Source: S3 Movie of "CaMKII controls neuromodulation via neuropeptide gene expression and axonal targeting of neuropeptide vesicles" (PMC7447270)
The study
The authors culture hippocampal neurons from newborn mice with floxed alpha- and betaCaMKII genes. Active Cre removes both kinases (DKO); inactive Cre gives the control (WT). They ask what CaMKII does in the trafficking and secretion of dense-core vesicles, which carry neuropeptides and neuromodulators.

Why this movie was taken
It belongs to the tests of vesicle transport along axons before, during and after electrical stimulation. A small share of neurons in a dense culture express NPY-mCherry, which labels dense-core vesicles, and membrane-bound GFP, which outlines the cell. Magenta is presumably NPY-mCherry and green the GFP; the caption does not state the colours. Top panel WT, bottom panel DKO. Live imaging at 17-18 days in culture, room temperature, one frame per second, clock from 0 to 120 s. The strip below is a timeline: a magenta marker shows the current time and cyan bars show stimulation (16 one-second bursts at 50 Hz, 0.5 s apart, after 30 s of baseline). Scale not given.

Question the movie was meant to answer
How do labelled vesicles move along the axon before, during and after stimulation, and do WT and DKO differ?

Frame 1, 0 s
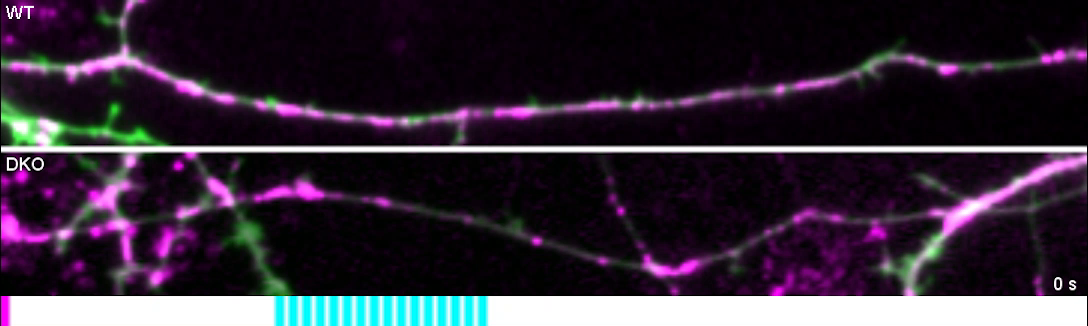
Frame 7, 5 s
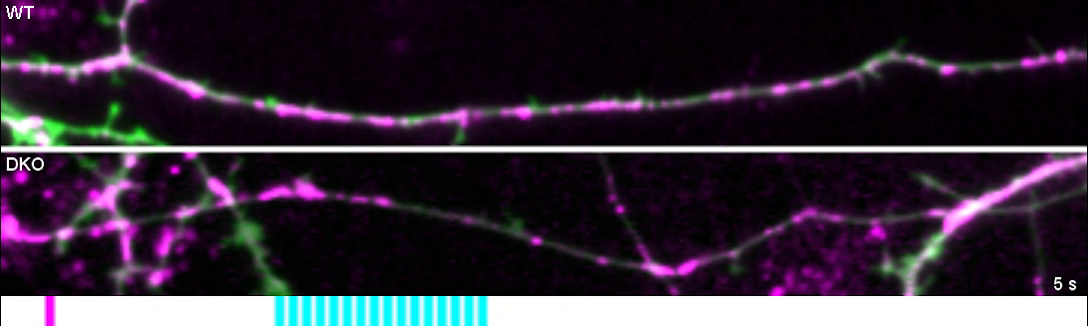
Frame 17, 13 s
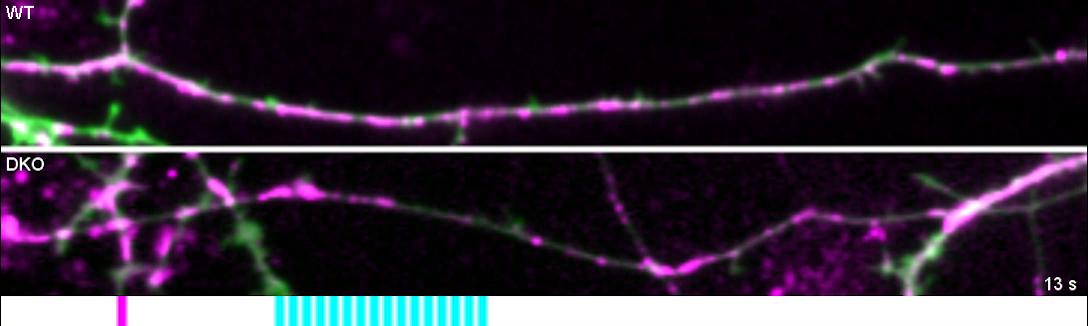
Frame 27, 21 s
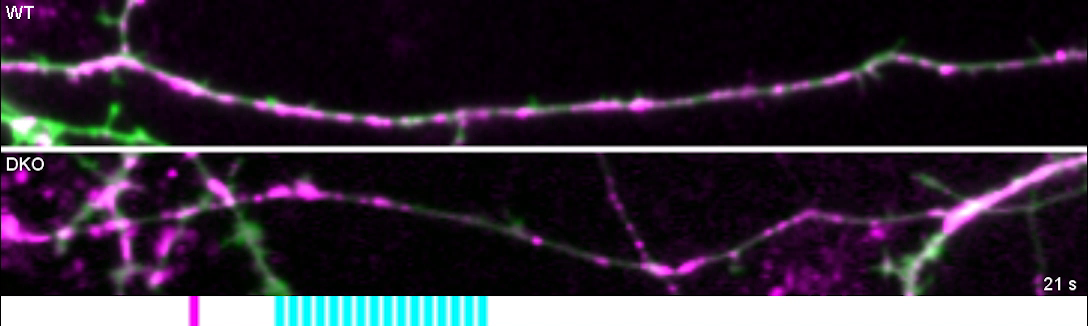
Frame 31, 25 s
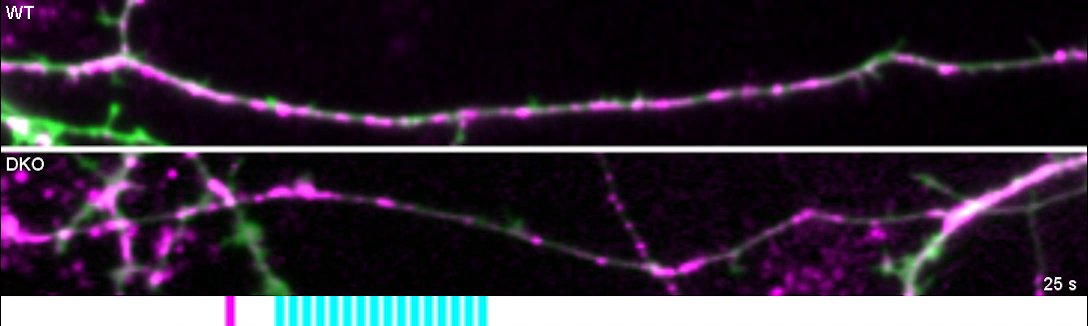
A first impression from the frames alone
A bright punctum with no visible GFP process lingers through baseline and bursts, then migrates to a neurite and stays. The punctum shifts slightly away from its start position in the first seconds and stays nearly still to about 50 s. From about 54-61 s it moves back the other way and onward, reaching the oblique neurite by about 85-95 s, and it remains there to the end. Neighbouring structures do not shift with it, so this is not field drift. It moves far more slowly than the axonal carriers, and no GFP-outlined process can be seen under it. It could be a lysosome or phagosome in an unlabelled glial cell that took up NPY-mCherry, a vesicle in a neurite too thin or GFP-poor to see, or debris carried by a motile process. Departure coincides with the end of the bursts. A delayed response of a non-neuronal cell to activity is possible, but one object cannot show it. The notes do not mention this object.

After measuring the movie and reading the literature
A vesicle paused, then reversed along a faint fibre
One bright spot that seemed to lie off any nerve fibre moves out and back along a very faint line also used by a second spot, so it is most likely ordinary vesicle cargo on a thin, barely labelled fibre.

What cannot be tested comes first: nothing here marks the organelle, the cell that owns the faint line, or an unstimulated control. Everything below rests on one spot in one movie.

The first reader saw a bright NPY-mCherry spot off any GFP-outlined process that waits through the bursts, leaves as they end and settles on an oblique neurite, perhaps an organelle in a glial cell. The spot and most of its motion are real. After removing 24 repeated frames, it moves about 10 display pixels in 13 s, rests until about 39 s, then returns and merges with the neurite at about 79-85 s. Its track spreads 6.2 px lengthwise and 0.39 px sideways. Three reference puncta do not make that trip.

The idea that nothing lies beneath it is probably wrong. With the spot gone, a thin red ridge lies on its path, with a weaker green one whose green-to-red ratio is about four times that of 50 isolated spots. Beyond the spot's reach, green stays steady while red varies more than twofold. A second faint spot travels the same line at 64-78 s; six parallel lines and seven later windows show nothing like it. 

The green evidence is weaker than my first test made it look. None of 3,000 dark lines matched it at a fixed offset, but with matched freedom of offset, 1.1% of local lines do, and 4.1% for the short stretch beyond the spot's reach. I rest the case mainly on the straight retraced path, the red ridge and the second carrier.

The stimulation link is untested. The spot stopped 17 s before the bursts and started back during them, which speaks against it; it sped up about 2 s after the train, and one axonal carrier that paused at about 34 s restarted near 51 s, which leaves it open. Staying at the neurite is not shown, because a blob cut by the panel edge was already there.

On the knockout axon, at least one carrier pauses twice and briefly reverses (by eye). In S2, one cargo lingers and leaves along a line crossing the AIS with no stimulus shown. The source paper's Fig 4H and S5 Fig show and score pausing and reversing vesicles, and PMC9718525 describes the same for NPY organelles in vivo.

My reading, at about 83%: ordinary two-way cargo transport with a pause on a thin, label-poor process, most likely a neurite. Glial uptake, about 10%, is not excluded.

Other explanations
1. Lysosome or phagosome in a glial cell: about 10%. For: neurons grow on glia; the paper says 5% of neurons carry the TetON reporters, but the passages read do not name a neuron-specific promoter, so a faintly labelled glial process is not excluded. Against: a straight narrow line carrying two puncta. 
2. Free debris or Brownian particle: about 2%. Against: 0.39 px lateral spread, retraced path, 26 s at rest. 
3. Drift or video artefact: under 1%; three reference puncta do not follow. 
4. Motile bead or filopodium tip: about 4%. Against: the ridge remains after the spot leaves. 
5. Separate question, green ridge is compression, glare or chance: about 15%. Ringing is visible at the bright spot and local null lines match it in 1-4% of cases; the ratio and time tests argue against. The red ridge and second carrier would still mark a process. 
6. Separate question, stimulation affected its timing: about 15%, untested. For: acceleration about 2 s after the train; one axonal carrier also restarted near 51 s after pausing from about 34 s; the paper reports slowing and stalling in stimulation. Against: this spot stopped 17 s before the bursts and started back during them.

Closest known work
Nearest: PMC7447270 (source, opened): same reporter, stimulus and pause/reverse behaviour; only the traced axon is scored. 
PMC9718525 (opened, passages): NPY-tagged organelles in mouse thalamocortical axons in vivo change direction, change speed and pause; also activity effects. 
PMC4341531 (opened, passages): mobile and stationary vesicles in hippocampal neurons, 16 x 50 Hz protocol; cites arrest of moving vesicles on stimulation; its subject is CAPS. 
PMC8551197 (abstract only): astrocytes take up and transport BDNF, a lead for the glial rival; no NPY. 
Left as new: nothing beyond one unremarked instance on a faint process.

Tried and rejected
Drift. Repeated frames: removed. Red bleed into green: unlikely. The first null for the ridge was too lenient (fixed offset, overlapping lines), so a local, offset-matched null was run and weakened the GFP claim. The first follower search gave mixed positions from the main spot's halo; replaced by a line scan with controls. Withdrawn: that reporters are made only in neurons (not shown in passages read). WT axon kymograph in a check was mis-drawn and is not used. No scale, so no micron speeds.

